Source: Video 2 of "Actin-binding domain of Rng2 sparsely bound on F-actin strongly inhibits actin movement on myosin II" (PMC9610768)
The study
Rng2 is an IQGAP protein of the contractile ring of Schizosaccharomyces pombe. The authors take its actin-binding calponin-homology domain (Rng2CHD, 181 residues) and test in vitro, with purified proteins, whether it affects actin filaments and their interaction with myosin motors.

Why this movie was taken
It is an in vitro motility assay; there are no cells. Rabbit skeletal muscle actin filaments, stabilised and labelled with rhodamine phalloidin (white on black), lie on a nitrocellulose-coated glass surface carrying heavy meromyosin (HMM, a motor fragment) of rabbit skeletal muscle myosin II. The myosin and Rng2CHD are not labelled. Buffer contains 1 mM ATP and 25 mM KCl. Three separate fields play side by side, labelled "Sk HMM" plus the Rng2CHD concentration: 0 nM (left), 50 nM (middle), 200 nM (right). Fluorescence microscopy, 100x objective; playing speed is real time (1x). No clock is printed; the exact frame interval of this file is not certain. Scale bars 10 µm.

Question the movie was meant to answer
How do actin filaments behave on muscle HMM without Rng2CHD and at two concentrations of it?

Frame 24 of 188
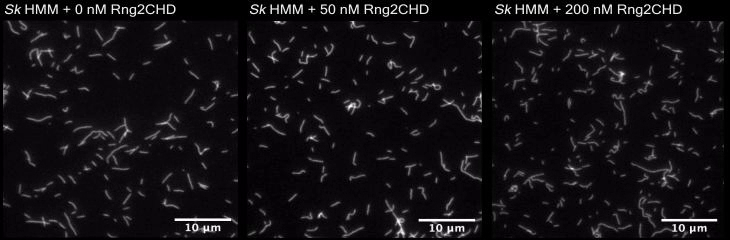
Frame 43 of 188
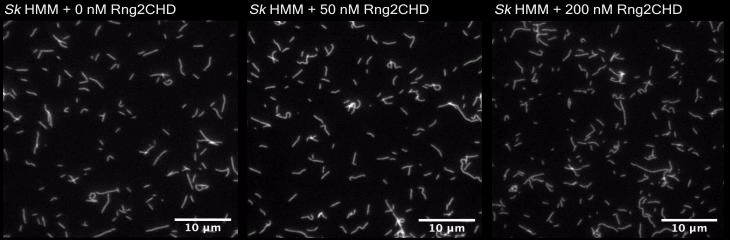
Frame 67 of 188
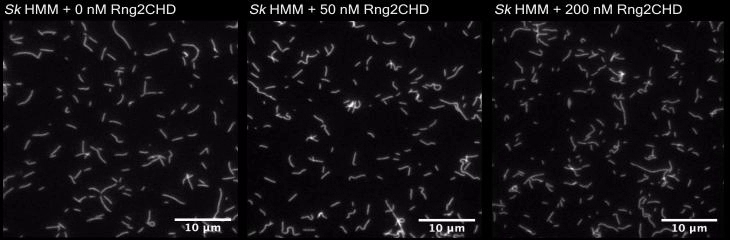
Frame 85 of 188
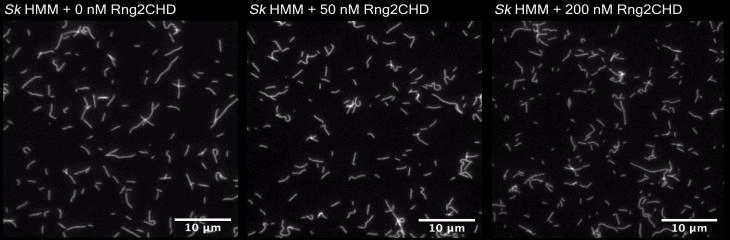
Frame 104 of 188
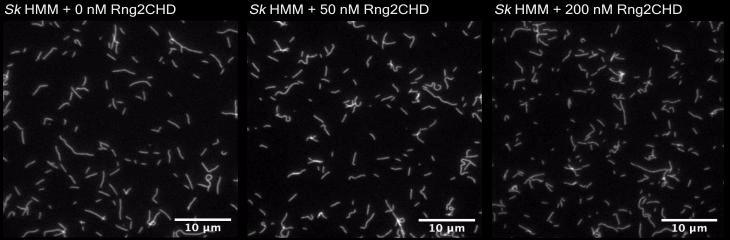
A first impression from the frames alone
At 200 nM actin creeps along its own axis at a few nanometres per frame. About one filament in five advances 0.2-0.55 µm from frame 19 to 188, each along its own axis and in different directions, while arrangement and bends persist. Stage drift would shift all filaments together. Sliding therefore seems extremely slowed rather than switched off. One inference is that strongly bound heads, or other lasting attachments, act as a brake that yields occasionally. Smooth creep would suggest continuous drag; jumps would suggest single release events. The contact sheets cannot distinguish these.

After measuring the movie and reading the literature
Actin called stalled still creeps forward, one way
In one recording made at a dose of a yeast protein that the authors describe as completely stalling actin on muscle myosin, 25 of 51 measurable actin filaments still crept along their own length, one way and at uneven speed, by a few nanometres per second, while their neighbours stayed still.

What is untested comes first. No recording at 200 nM Rng2CHD and 25 mM KCl without ATP, with varied ATP alone or with varied HMM exists among the files, and the condition was filmed once. That myosin drives the creep, and what resists it, are inferences. The nearest independent field, 200 nM at 75 mM KCl (Video 6), shows no creep: 1 of 23 rods passes 45 nm along its axis, 2 of 23 across. It differs in salt and lasts 21 frames of unverified interval, so it may be too short, but it does not support generality. The authors also saw no movement there.

Within the one field the observation is firm. Actin on HMM alone advances 0.96 µm per frame; with 4.1 µm/s and 4 fps in the paper the interval is about 0.25 s. At 200 nM, 25 of 51 rods shift more than 45 nm along their axis and 1 of 51 across it; 10 of 51 pass 200 nm, none across. Drift is at most 11 nm, directions are scattered, and both ends go the same way. Video 4 left is the same recording encoded separately and agrees, r = 0.998.

The first reader could not tell creep from jumps or reversals. When direction is set from the first half alone, 25 of 25 rods continue forward, with 51 forward and 0 backward large windows; sign-shuffled traces yield few movers and many reversals. The pace is uneven in 13 of 13 fast rods, a median 5.6 times more variable than constant-speed copies carrying the same noise. Against a uniform effect, 19 of 53 rods barely move. Rods at 50 nM that stayed put seldom creep (2 of 17), but 36 others left the sample, so I do not count that as a control.

"Slowed rather than switched off" is thus supported here, most simply as residual motor-driven sliding. A yielding brake of strongly bound heads is not established. Unevenness and starts and stops fit it; the lack of length dependence does not help it, and the authors reject it, favouring weaker force plus stronger weak binding while conceding that cross-links may add load.

The paper already prints 5.7 ± 4.3 nm/s, against its wording "completely stalled"; I measure 2.6. PMC5524339 describes stop-and-go sliding with sparse strong heads but discards displacements this small. What remains is the one-way, uneven, filament-to-filament time course: a modest addition from one field.

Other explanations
1) Stage drift or flow: drift at most 0.06 px, scattered directions. <0.01.
2) Encoding or tracker artefact: two encodings agree, injected shift recovered, across-axis null 1 of 51, constant-speed synthetic rods come out smooth. About 0.02.
3) Strongly bound heads or cross-links acting as a brake that sometimes yields (first reader): for, uneven pace in 13 of 13 and start/stop in 6 rods; against, no length dependence and the authors' rejection because S1/HMM binding fell or did not rise and buckling was rare; they concede a few cross-links may add load. No test here separates it from weak-binding load. About 0.3.
4) Damaged heads alone: known obstacle, 17% immobile in control, but slowing rises with Rng2CHD. About 0.05.
5) Passive motion along the axis: 0 backward of 51 large windows with independently set sign; sign-shuffled null gives 12. About 0.03. Slow elastic relaxation of a strained filament would also be one-way and is not formally excluded, about 0.05; 457 nm in a 1.9 µm rod with both ends moving argues against it.
6) Growth or shortening: both ends move the same way, phalloidin-stabilised. About 0.02.

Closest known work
Nearest: PMC9610768 (source, opened): same recording and condition; prints a mean of 5.7 nm/s. Left as new: only the time course (one-way, uneven, very different between filaments), from one field.
PMC5524339 (opened): 0.01% strongly binding G680V myosin among muscle HMM gives intermittent sliding. Same: sparse strong attachments, stop-and-go. Differs: fast runs about twice normal speed; displacements <0.2 µm in 10 s were discarded, which would remove creep like this.
PMC6494787 (opened): dead heads obstruct sliding and lower the motile fraction; no actin-binding protein.
Warshaw et al. 1990, cited in the source, not opened: weakly bound heads slow and finally stop filaments.
PMC6050972 and PMC8315802: search openings only.

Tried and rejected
First tracking returned all zeros (single-precision fault); redone. Rejected: drift, flow, encoding, growth, passive diffusion; length dependence absent. V4 left as a repeat: same recording. V6 200 nM/75 mM KCl as a repeat: no creep, 1 of 23, short and different salt. The 50 nM stay-put rods as a control: withdrawn, selection. The Fisher test first used 26 of 51; the exact count is 25. The 109:1 window ratio is replaced by the independent 51:0. The ~9 nm excess-variance figure is not claimed as a unit step. Nine literature searches found no report of this creep.

